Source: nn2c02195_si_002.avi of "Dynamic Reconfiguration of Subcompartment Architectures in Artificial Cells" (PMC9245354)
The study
The authors build artificial cells, with no living material, from giant lipid vesicles (5–50 µm) with positively charged membranes (10% DOTAP, 90% POPC). Inside are many negatively charged vesicles of about 100 nm, the subcompartments (5% DOPG), designed to be attracted electrostatically to the giant vesicle's inner surface. They test how chemical and mechanical stimuli affect where the subcompartments sit.

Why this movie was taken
It is the mechanical test. Optical tweezers (laser trap) are used to pull a thin membrane tether from an artificial cell. Single grayscale panel, fluorescence microscopy; in these experiments the subcompartment membranes carry 1% Rh-PE, so brightness reports the subcompartments; individual ones are too small to resolve. The outside solution contains glucose and 0.1 M salt (KCl in the figure legend, NaCl in the methods). Gold nanoparticles (150 nm) were added to the vesicles. Scale bar 10 µm. Frame interval not stated and no clock printed. It is unsure which of the paper's two tether-forming arrangements is shown.

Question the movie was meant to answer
Does pulling a membrane tether affect how the subcompartments are distributed in an artificial cell, and if so, how?

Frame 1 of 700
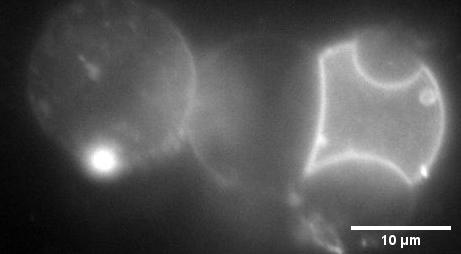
These artificial cells are giant lipid vesicles enclosing a crowd of roughly 100 nm vesicles, the subcompartments. Their only organising forces are physical: the cationic outer membrane attracts the anionic subcompartments, thermal motion disperses them, and salt screens the attraction where it reaches both surfaces. Pulling a tether draws membrane from the giant vesicle into a thin tube, which raises tension and creates a highly curved site. The experiment asks whether subcompartments then redistribute, for instance toward or into the tether.

No tether is visible yet, and the vesicles sit in a touching cluster. The artificial cell with inward-curved sides has a bright Rh-PE rim around a moderately bright lumen, as expected if many subcompartments line its membrane while others remain free. Rhodamine lipid transferred by fusion could also light the rim. Its concave sides follow rounded neighbours, suggesting that it is deflated enough to yield to them. The larger artificial cell, about 17 µm across, has a faint rim and scattered patches, so its subcompartments are probably fewer or partly clustered. The intense spot of about 3 µm at its edge may be a subcompartment or lipid aggregate, perhaps with gold, and is a plausible trap handle, but this frame cannot establish that.

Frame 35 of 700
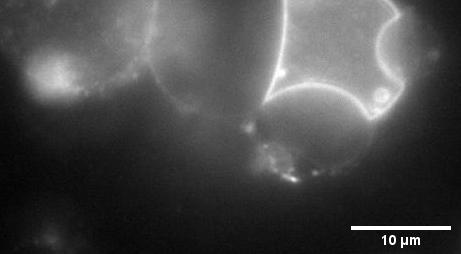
No tether has been pulled yet, and the subcompartments keep their arrangement. The cluster is being repositioned, and the large aggregate blurs as it leaves focus, so its dimming is not loss of lipid.

The concave artificial cell keeps a bright rim and an evenly lit lumen, as expected if bound and free subcompartments coexist, though rim dye could still come from fusion. Its upper neighbour lags several micrometres behind the rest of the cluster during the early move and then holds. The indentation it makes therefore ends closer to the lower one, and the free edge between them shortens to about 5 µm. The neighbour has probably rolled along the yielding membrane, as it would if something such as the trap held it back; a different optical section may add to the change.

The neighbour below, about 12 µm wide, has a round, faint outline, consistent with a tenser membrane pressing into the softer cell. Bright grains line its free side, probably clustered subcompartments or lipid debris.

The small ring-shaped vesicle fades and then reappears beside the displaced indentation, near the bright spot by the lower corner, plausibly by leaving and re-entering focus.

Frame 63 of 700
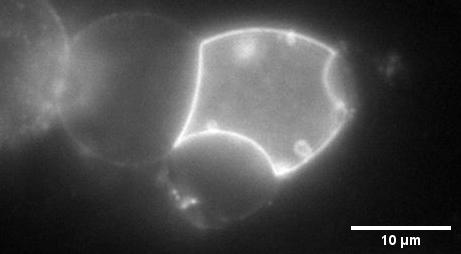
No tether is visible in this interval, and the subcompartments keep their distribution, so this remains the state before pulling. After a quick repositioning of about 10 µm brings the whole concave artificial cell into view, the cluster barely changes.

Where this cell touches its three rounder neighbours its membrane bows inward, but its free edges bulge outward and meet the contacts at sharp corners. Adhesion pulling a slack vesicle against tenser ones would produce this shape. The Rh-PE rim is bright along free edges as well as contacts, so subcompartments (or dye transferred by fusion) are not confined to where vesicles touch. The lumen stays evenly lit.

The free edge between the right and lower indentations is now roughly 9 µm rather than 5 µm. The small dim neighbour at the right contact again moves 2–3 µm less than the rest of the cluster, so it has probably slid or rolled along the soft membrane once more, as if held back by the trap; a changed optical section may contribute.

The small ring-shaped vesicle only jiggles beside the membrane, so it is probably loosely held there rather than drifting freely.

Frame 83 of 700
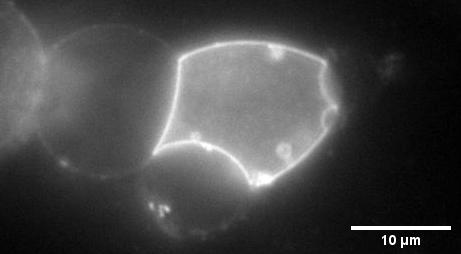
The artificial cell now begins to be drawn away from the small dim neighbour at its right contact, although no tether shows and the subcompartments keep their arrangement: the rim stays bright all round and the lumen evenly lit. For most of the interval the vesicles nearly hold still, while a small bright grain wanders near the ring-like vesicle under the upper free edge. The grain is probably a subcompartment cluster driven by thermal motion, so at least some of the contents are not bound.

Near the end the cluster jumps by about 1.8 µm, but the right contact follows only partly. The cell lengthens from about 13.4 to 14.4 µm between its upper corners, and the contact flattens and shortens from about 5.2 to 4.6 µm. A faint object beyond the contact does not move at all. This is what a pull would look like if the trap held the dim neighbour while the rest of the cluster was moved away. A new optical section also contributes, because a blurred patch vanishes and a rounded pocket about 2 µm wide appears at the contact.

The faint object may lie on the far side of the neighbour, but no membrane visibly links it to the cell here.

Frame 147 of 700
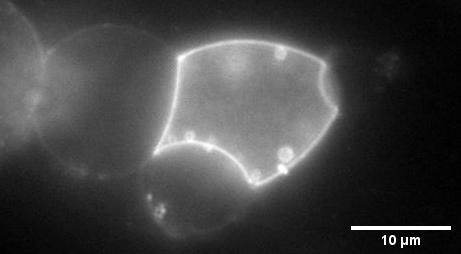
The artificial cell still shows no tether, and its subcompartments keep their resting arrangement, with a bright Rh-PE rim and a diffusely lit lumen. The main movement is at the lower corner, where the intense lipid-rich aggregate slides along the free membrane, from about 1 µm to about 3 µm from the corner. It goes a little way early, pauses, then makes most of the move near the end. It stays at the membrane throughout, so it is probably adhering to a fluid bilayer that lets it diffuse sideways; a pull from the trap cannot be excluded.

The late step coincides with sharper focus, which now resolves several membrane-associated bodies as small rings. These are probably inner vesicles far larger than 100 nm, left from preparation or grown by fusion, rather than solid clusters.

The rounded pocket at the right contact disappears midway without a cluster shift, so a small vesicle there may have moved out of the section.

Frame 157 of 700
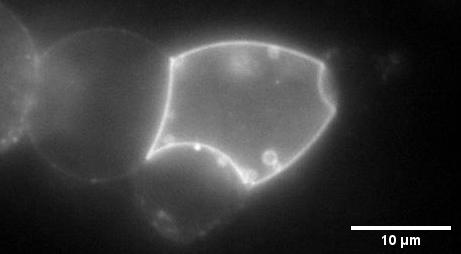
The artificial cell is stretched slightly further but has no clear tether and shows no redistribution of subcompartments: its Rh-PE rim is bright all round and its lumen evenly lit. Rim, lumen and the neighbouring vesicles all dim together by roughly 10–20%, which points to weaker illumination rather than loss or release of subcompartments. The cluster retreats about 0.7 µm in small steps while the right contact stays nearly in place, so the upper corners move apart to about 15 µm, continuing the pull.

The brightest aggregate disappears from the membrane within two frames, while the ring-shaped vesicle beside it stays. It most likely left the focal plane. Such quick loss weakens my earlier reading that it slid along the bilayer, since a focus change could have swapped one body for another.

The ring-shaped vesicle moves somewhat less than 1 µm toward the lower corner relative to the cell, mostly at the end, so it is probably only loosely held. Bright bodies gather briefly in the upper corner beside the large neighbour, then fade, which may be focus.

A faint stub about 1 µm long projects from the corner above the right contact. It could be a membrane protrusion, but also the edge of the dim neighbour.

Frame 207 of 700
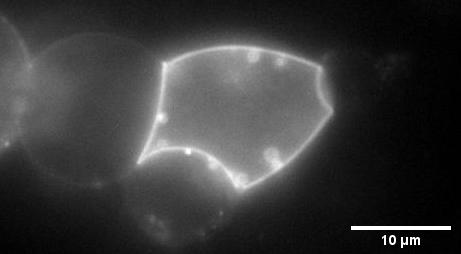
The artificial cell is being stretched further as the cluster creeps away from the dim neighbour, but no tether is visible, the stub at the upper corner by the right contact has not lengthened, and the Rh-PE signal still fills both rim and lumen. It holds still at first. Then, over the last ten frames or so, the cluster retreats by about 0.8 µm while the right contact stays put, so the upper corners end almost 16 µm apart. The slack membrane yields without shedding its bright rim.

Along the free upper edge, an inner vesicle about 1 µm wide slides gradually about 2 µm away from the right contact, following the rim. Most of this comes before the stretch, so the vesicle is probably held near the fluid bilayer but free to move along it, by diffusion or weak flow. The compact spot on the lower contact keeps its place, so it may be pinned between the two adhering membranes.

A bright body sharpens on the contact with the large neighbour, where a faint glow already lay. The bodies in the upper corner then vanish and the ring-shaped vesicle blurs. These changes probably reflect focus, not recruitment or loss of subcompartments.

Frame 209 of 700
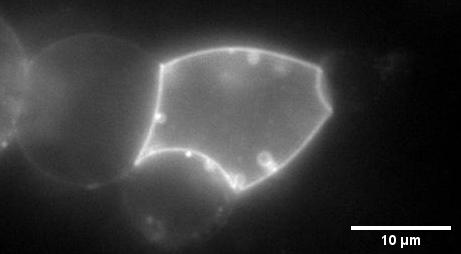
The artificial cell continues to yield to the pull, with no visible tether and no change in the overall split of Rh-PE between bright rim and diffuse lumen. Over these two frames its corners by the large neighbour move outward by about 0.25 µm while those by the right contact hold. This repeats the preceding small steps, so a little more stretching is the likeliest reading, although inner bodies sharpening and fading at the same time show that focus shifts too.

The sharper view shows how the contents attach. The vesicle near the lower corner is again a ring with a dimmer interior, joined to the free membrane by a bright grain, probably a lipid or subcompartment cluster acting as adhesive. On the large neighbour's contact, a similar bright spot sits on the membrane with a rounder, dimmer vesicle on its lumen side. The compact spot on the lower contact lies just on the neighbour's side of the rim, so it may belong to the neighbour or the interface rather than this cell's contents.

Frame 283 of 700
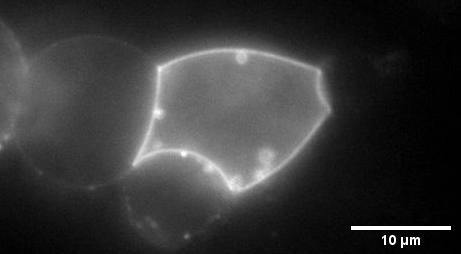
The artificial cell is held almost still in its stretched state: no tether is visible, the stub near the right contact has not grown, and Rh-PE remains split between bright rim and diffuse lumen. Its shape hardly changes in this interval, so the partly stretched cell and its adhesion can bear the current pull. What the interval shows is how mobile the attached contents are.

Near the lower corner, the bright grain beneath the ring-shaped vesicle moves over 1 µm along the free membrane toward the corner, while the ring stays nearly in place and ends slightly further inward. The two are therefore not rigidly joined. The grain probably slides on the fluid bilayer while the ring stays loosely tethered through other lipid material, although its late blurring suggests it also moves out of focus.

The inner vesicle on the upper edge shifts about 1 µm further from the right contact, but with small reversals, favouring diffusion over the steady drift I suggested earlier. The compact spot on the lower contact stays put, and a faint grain comes and goes in the lumen. Grains on the lower neighbour sharpen, most likely because of focus.

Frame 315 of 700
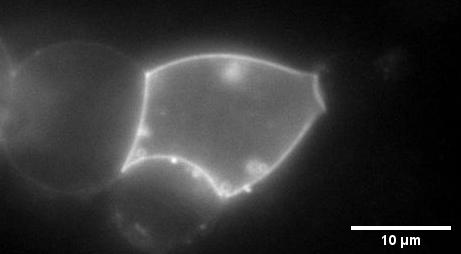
The artificial cell is pulled further: in several short steps its body retreats about 1.2 µm while the right contact gives way by only about half as much. The upper corners end almost 17 µm apart. The contact shortens from about 4.2 to 3.6 µm and straightens, so adhesion to the dim neighbour is probably peeling at its edges. No tether shows, and Rh-PE stays divided between bright rim and diffuse lumen, so this much stretching causes no general redistribution of subcompartments.

Early on, several inner bodies swap at once: the spot on the large neighbour's contact vanishes and a blurred body appears beneath the upper edge. This coincides with the first step, so a new focal depth explains it better than coordinated movement. After that, a faint grain appears inside the contact with the large neighbour and wanders to about 1.5 µm from the membrane. It is probably a small subcompartment cluster diffusing freely.

Near the lower corner, the bright grain now sits on the outer side of the rim, apart from the ring-shaped vesicle inside. My earlier idea that it glues the ring to the membrane therefore looks doubtful; it may be an external aggregate. The ring gains a second lobe late, probably a neighbouring vesicle coming alongside or into focus.

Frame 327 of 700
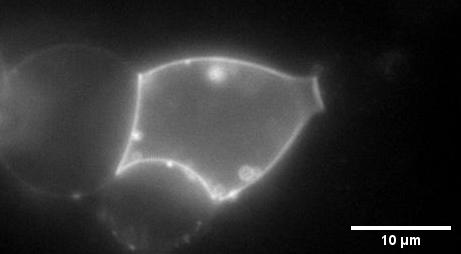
The artificial cell starts to form a neck under the continuing pull, although no thin tether exists yet. The right contact stays nearly fixed while the other corners creep away from it and then step further at the end, about 0.5–0.7 µm in all, so the upper corners are now about 17.5 µm apart. Beside the contact, both free edges curve inward into a short, broad neck.

A slack membrane held at one patch as the cluster moves would deform this way. The anchor is the patch adhering to the dim neighbour, which itself appears to be held in place, probably by the trap. In related vesicles pulled apart with optical tweezers, the adhesion patch likewise shrinks before a tether appears (PMC5951844).

Rh-PE stays split between rim and lumen, with no accumulation at the neck, so subcompartments are not visibly drawn there. The vesicle under the upper edge sharpens within two frames, most likely a focus change, then travels with the cell.

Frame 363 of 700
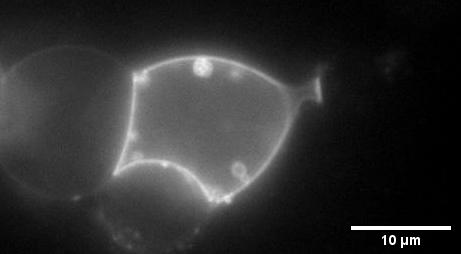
The artificial cell is now being drawn out at its right contact: the short, broad neck narrows to about 2 µm and lengthens to nearly 3 µm, gradually at first, then most clearly at the end. The contact stays nearly fixed while the far corners retreat by roughly half a micrometre, and the body rounds up behind the neck. The contact patch shortens from about 3.2 to 2.4 µm, probably because adhesion peels from its edges. A patch that becomes small enough makes a thin tether cheaper than further peeling, as proposed for related tweezer-pulled vesicles (PMC5951844), so this neck may be close to collapse.

The rim away from the neck is as bright relative to the lumen as before, so stretching the cell has not released its bound subcompartments. Rh-PE does not accumulate in the neck, which looks dimmer than the lumen. Its smaller depth could explain that without subcompartment exclusion. The vesicle under the upper edge resolves into a grainy sphere, perhaps packed with smaller vesicles, while the ring-shaped vesicle stays linked to the membrane through a small body.

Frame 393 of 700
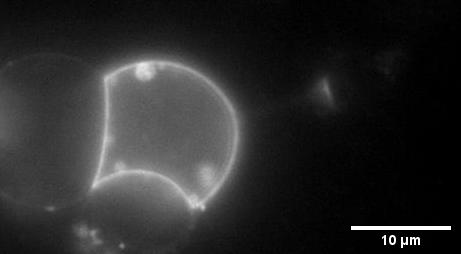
The wide neck has now collapsed, and the artificial cell has rounded up, leaving a thin membrane tether to the patch behind. The neck is gone within the first two frames; the gap from body to patch reaches about 8 µm soon after, then barely changes. The patch stays nearly fixed as a small triangle, its point initially toward the cell, as a tether's flared base would be. A faint, straight line persists across the gap, so the membrane has not been cut. Membranes pulled by a patch commonly collapse this way, because a narrow tube costs less energy than a wide neck under tension.

The body shortens from about 16 to 13 µm, and the grainy sphere shifts 2–3 µm along the rim toward the large neighbour, mostly during retraction, probably carried by membrane and lumen flow. Rh-PE remains in a bright rim and a dimmer lumen without gathering where the tether joins. Forming the tether and recoiling are therefore not enough by themselves to release the bound subcompartments at once. The ring-shaped vesicle's blurring is probably defocus.

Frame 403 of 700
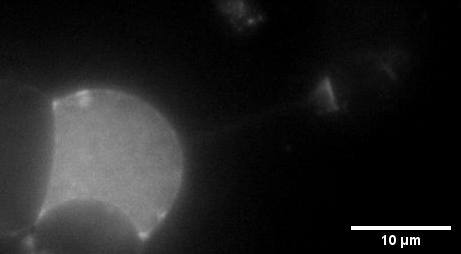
Subcompartments have come off the membrane and dispersed through the artificial cell, the first clear redistribution in this movie. The cell moves away in quick steps, stretching the tether from about 8 to 13 µm as a faint line to the patch. The rim is still bright after the first step. It then fades over about six frames while the stretching continues, along free edges and contacts together, from about 1.5 times the adjoining lumen to no brighter than it, as the lumen brightens by about half. Defocus alone does not explain this, since the cell's outline and patch stay defined and the lumen gains signal.

Lipid fused into the membrane could not disperse this way, so most of the rim signal probably came from bound subcompartments. Release everywhere together suggests a cell-wide cause. Salt entering to screen the attraction would fit. Its route is a guess: vesicle bilayers lyse near 30–40 mN/m (PMC4197780), which a tether pulled from so slack a cell probably does not approach, so a pore would need a weak spot or local laser heating of gold. Tension might also weaken binding directly. Bright bodies at the corners and upper edge probably stay attached through stronger adhesion or fused lipid.

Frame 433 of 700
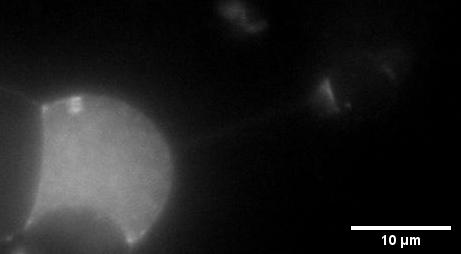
The artificial cell keeps its subcompartments dispersed while the tether stays attached: the Rh-PE rim does not rebuild along free edges or contacts, and the lumen stays evenly bright. Free vesicles of 100 nm should keep colliding with the membrane, so this lack of recapture points to a lasting loss of attraction. Salt that entered through a brief pore would explain that, but so would tension that the tether still maintains. The lumen shows no obvious loss and no plume leaves the cell, so any pore probably let out few subcompartments.

The cell holds still for most of the interval, then shifts about 1 µm away from the nearly fixed patch, stretching the tether to roughly 14–15 µm. The tether stays faint, with no sign that subcompartments enter it; pulled tubes are typically narrower than they are.

The grain near the lower corner slides about 1 µm toward that corner early on, still attached to a fluid membrane. The grainy sphere also stays at the upper edge, and its late sharpening is probably focus.

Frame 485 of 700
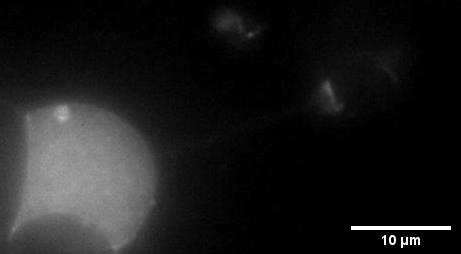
The artificial cell keeps its subcompartments free in the lumen while the tether is drawn out further, so continued pulling neither rebuilds the bound layer nor drives another redistribution. The cell and its attached neighbours retreat from the nearly fixed patch in small steps, about 1.7 µm in all, lengthening the tether to roughly 16 µm. The body keeps its width of about 13 µm, as expected because a thin tube needs very little of the membrane of so large a vesicle. The tether remains a faint line, with no bright subcompartments visibly entering it.

The contact with the large neighbour shows only a thin, weak line, too slight to count as recapture. The grainy sphere travels with the cell beside the upper edge, so it probably remains attached. Late on, a small grain appears on the free edge, about 5 µm from where the tether joins. It is probably an adhering aggregate that drifted into view or focus, rather than tether-directed accumulation.

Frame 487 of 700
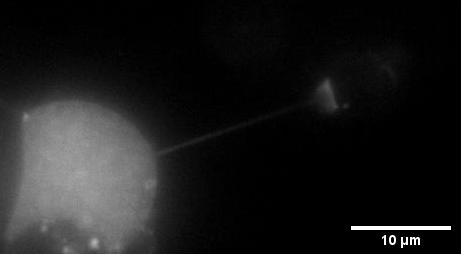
The artificial cell is still joined to the patch by one continuous membrane tether, which comes into focus within two frames as a straight line about 17 µm long. Its straightness is consistent with a tube held under tension. The simultaneous loss of the grainy sphere and appearance of grains on the lower neighbour point to a new focal depth, so neither the tether's sudden clarity nor these bodies mark real redistribution.

Rh-PE is clearly present along the tether, more strongly near the cell and fading toward the patch, perhaps because the tube tilts out of focus. Some rhodamine lipid probably fused into the outer membrane and flowed into the tube; subcompartments inside remain possible, so my earlier impression that none entered rested on a defocused line and is unproven.

The tether's base shows no bright accumulation, and the rim remains absent at this depth too, which supports lasting dispersal of subcompartments through the lumen.

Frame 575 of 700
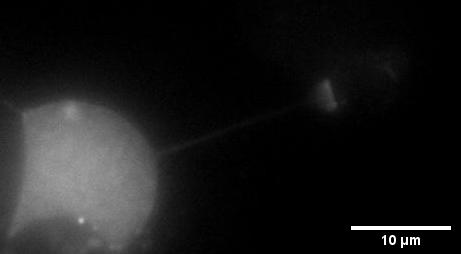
The artificial cell has reached a steady state under a sustained pull: the tether stays near 17 µm, the patch stays fixed, and the subcompartments remain dispersed. The Rh-PE rim has not rebuilt about 170 frames after release, and no signal builds up at the tether base. The attraction is therefore lastingly weakened, but with the tether still attached, neither entered salt nor maintained tension can be excluded.

The tether fades just as the grainy sphere reappears under the upper edge, so the return to a different focal depth, rather than loss of lipid from the tube, best explains its dimming.

The attached bodies show that the membrane is still fluid. The grainy sphere drifts about 1 µm along the upper edge away from the large neighbour, then stops, probably by diffusion because the cell itself holds still. The compact spot on the lower contact barely moves, as expected if it is pinned between adhering membranes.

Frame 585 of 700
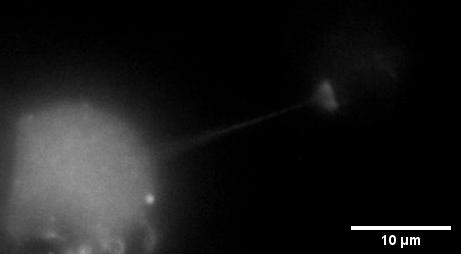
The artificial cell keeps its steady state, with the tether still about 17 µm long, the patch fixed and the subcompartments dispersed. The grainy sphere fades gradually, then the cell's edge blurs abruptly in the last two frames, so a shift in focal depth explains most of the change.

That shift shows how the tether runs. It was sharper near the cell, but is now sharp at the patch, where it flares into the triangular base, and blurred near the cell. The tube therefore probably slopes through depth, which supports tilt rather than a lipid gradient as the cause of the fading I noted at frame 487.

A bright grain appears on the free edge about 5 µm from the tether's base, near where one was seen around frame 485. It is probably the same adhering aggregate back in focus, not the lower-contact spot having jumped 7 µm. No bright rim or build-up at the base is evident, although blurring now makes both harder to judge.

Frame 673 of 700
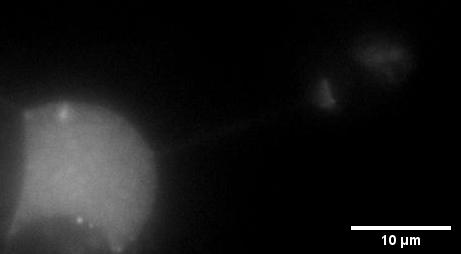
The artificial cell stays in its pulled steady state, with its subcompartments still dispersed. The cell and patch hold their places, so the tether remains about 17 µm long. As the focal depth sweeps through the cell, its edge sharpens without revealing a bright Rh-PE rim on the free membrane or contacts. This removes the doubt left by the blurred edge at frame 585 and supports a lasting loss of binding, whether from entered salt or maintained tension.

Midway, the tether sharpens where it meets the cell, and its base shows no bright accumulation, so subcompartments do not visibly gather at this curved junction. The tether then fades as the grainy sphere returns under the upper edge, repeating the earlier pairing and favouring defocus over tube loss. The free-edge grain briefly elongates and disappears, probably leaving focus.

A diffuse, roughly 5 µm glow brightens early beyond the patch and stays there. It overlaps the far part of the dim neighbour, whose faint outline runs from the patch to that region, so it is probably lipid in or on that vesicle. It joins the tether only through the patch and does not report release from the artificial cell.

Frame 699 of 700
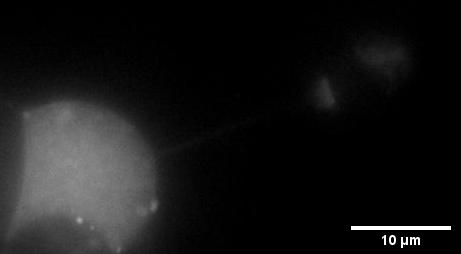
The artificial cell ends the movie with its tether attached and its subcompartments dispersed. The patch holds its place about 17 µm away, and no bright Rh-PE rim returns and no signal builds up at the tether base.

The grainy sphere fades gradually while the spots on the lower contact vanish and then return in place, so focus is sweeping through fixed bodies. In the last few frames the tether sharpens near the cell, and a bright grain reappears on the free edge about 5 µm from its base, with a rounder, dimmer body on the lumen side. The grain's return to this site supports one lasting aggregate, and the pair may be the early grain and ring-shaped vesicle.

For this cell, drawing out a tether was followed by abrupt, lasting release of subcompartments from the membrane, not their visible gathering at the curved junction. Salt entry remains my favoured guess because the rim never returns, but its route is unknown. Direct tension effects are not excluded, nor is heating of gold by the trap, which can exceed 100 °C locally at powers used in related vesicle work (PMC5951844).

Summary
This artificial cell is a cationic giant vesicle that holds anionic subcompartments against its membrane by electrostatic attraction, while thermal motion keeps others free. At first it sits among adhering neighbours, with a bright Rh-PE rim around a moderately bright lumen. From about frame 83 the cluster is stepped away from a small dim neighbour that stays put, probably held by the trap. By frame 363 the cell has stretched from about 13 to 18 µm between its upper corners, and the shared contact has shrunk from about 5 to 2.4 µm and drawn out a neck. Within two frames the neck collapses; by frame 393 the body has shortened to about 13 µm and a thin tether of about 8 µm joins it to the patch. The rim stays bright throughout.

Around frames 393–403 the tether lengthens quickly to about 13 µm. During this stretch, over about six frames, the rim fades everywhere and the lumen brightens by about half, so most bound subcompartments have probably been released. The tether reaches about 17 µm by frame 487, and through frame 699 the rim does not rebuild. Real times are unknown because the frame interval is not given.

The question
Yes, for this cell: pulling a tether was followed by redistribution of subcompartments from the membrane into the lumen. The change was abrupt, cell-wide and lasting, with no visible gathering at the tether base. Frames 83–393 show stretching, neck collapse and a short tether with the rim still bright, frames 393–403 the release during rapid extension, and frames 403–699 its persistence.

The movie answers clearly what happened but only partly why. Salt entering the cell would screen the attraction and is my favoured explanation, but no pore or salt entry is visible. Vesicle bilayers lyse near 30–40 mN/m (PMC4197780), probably far above what this pull reaches, so a pore would need a weak spot or local laser heating of gold, which can exceed 100 °C (PMC5951844). A direct effect of tension on binding remains possible. One cell without an unpulled control cannot prove causation.

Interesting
1. The cell remains pressed against its neighbours after its rim is lost (frames 485 and 699). Adhesion between vesicles may therefore not need the inner bound layer; in related vesicles, outside salt drives adhesion (PMC5951844), and trapped lipid or subcompartments could also bridge them. Persistence is clear, the mechanism a guess. Varying outside salt, or omitting subcompartments, would test it.

2. Micrometre-sized inner bodies, including the grainy sphere, stay near the membrane when the rim disperses (frames 327 and 485). Larger contact areas or partial fusion may hold them. I am moderately sure they remain attached, unsure how. Confocal imaging with lipid-mixing and content-mixing dyes could distinguish these.

3. The tether carries Rh-PE (frames 487 and 699), although the rim has gone. A little rhodamine lipid may have fused into the outer membrane, or subcompartments may lie inside the tube. The signal is fairly certain, its source not. Photobleaching a tether segment, with a separate dye inside the subcompartments, could separate lipid flow from trapped vesicles.

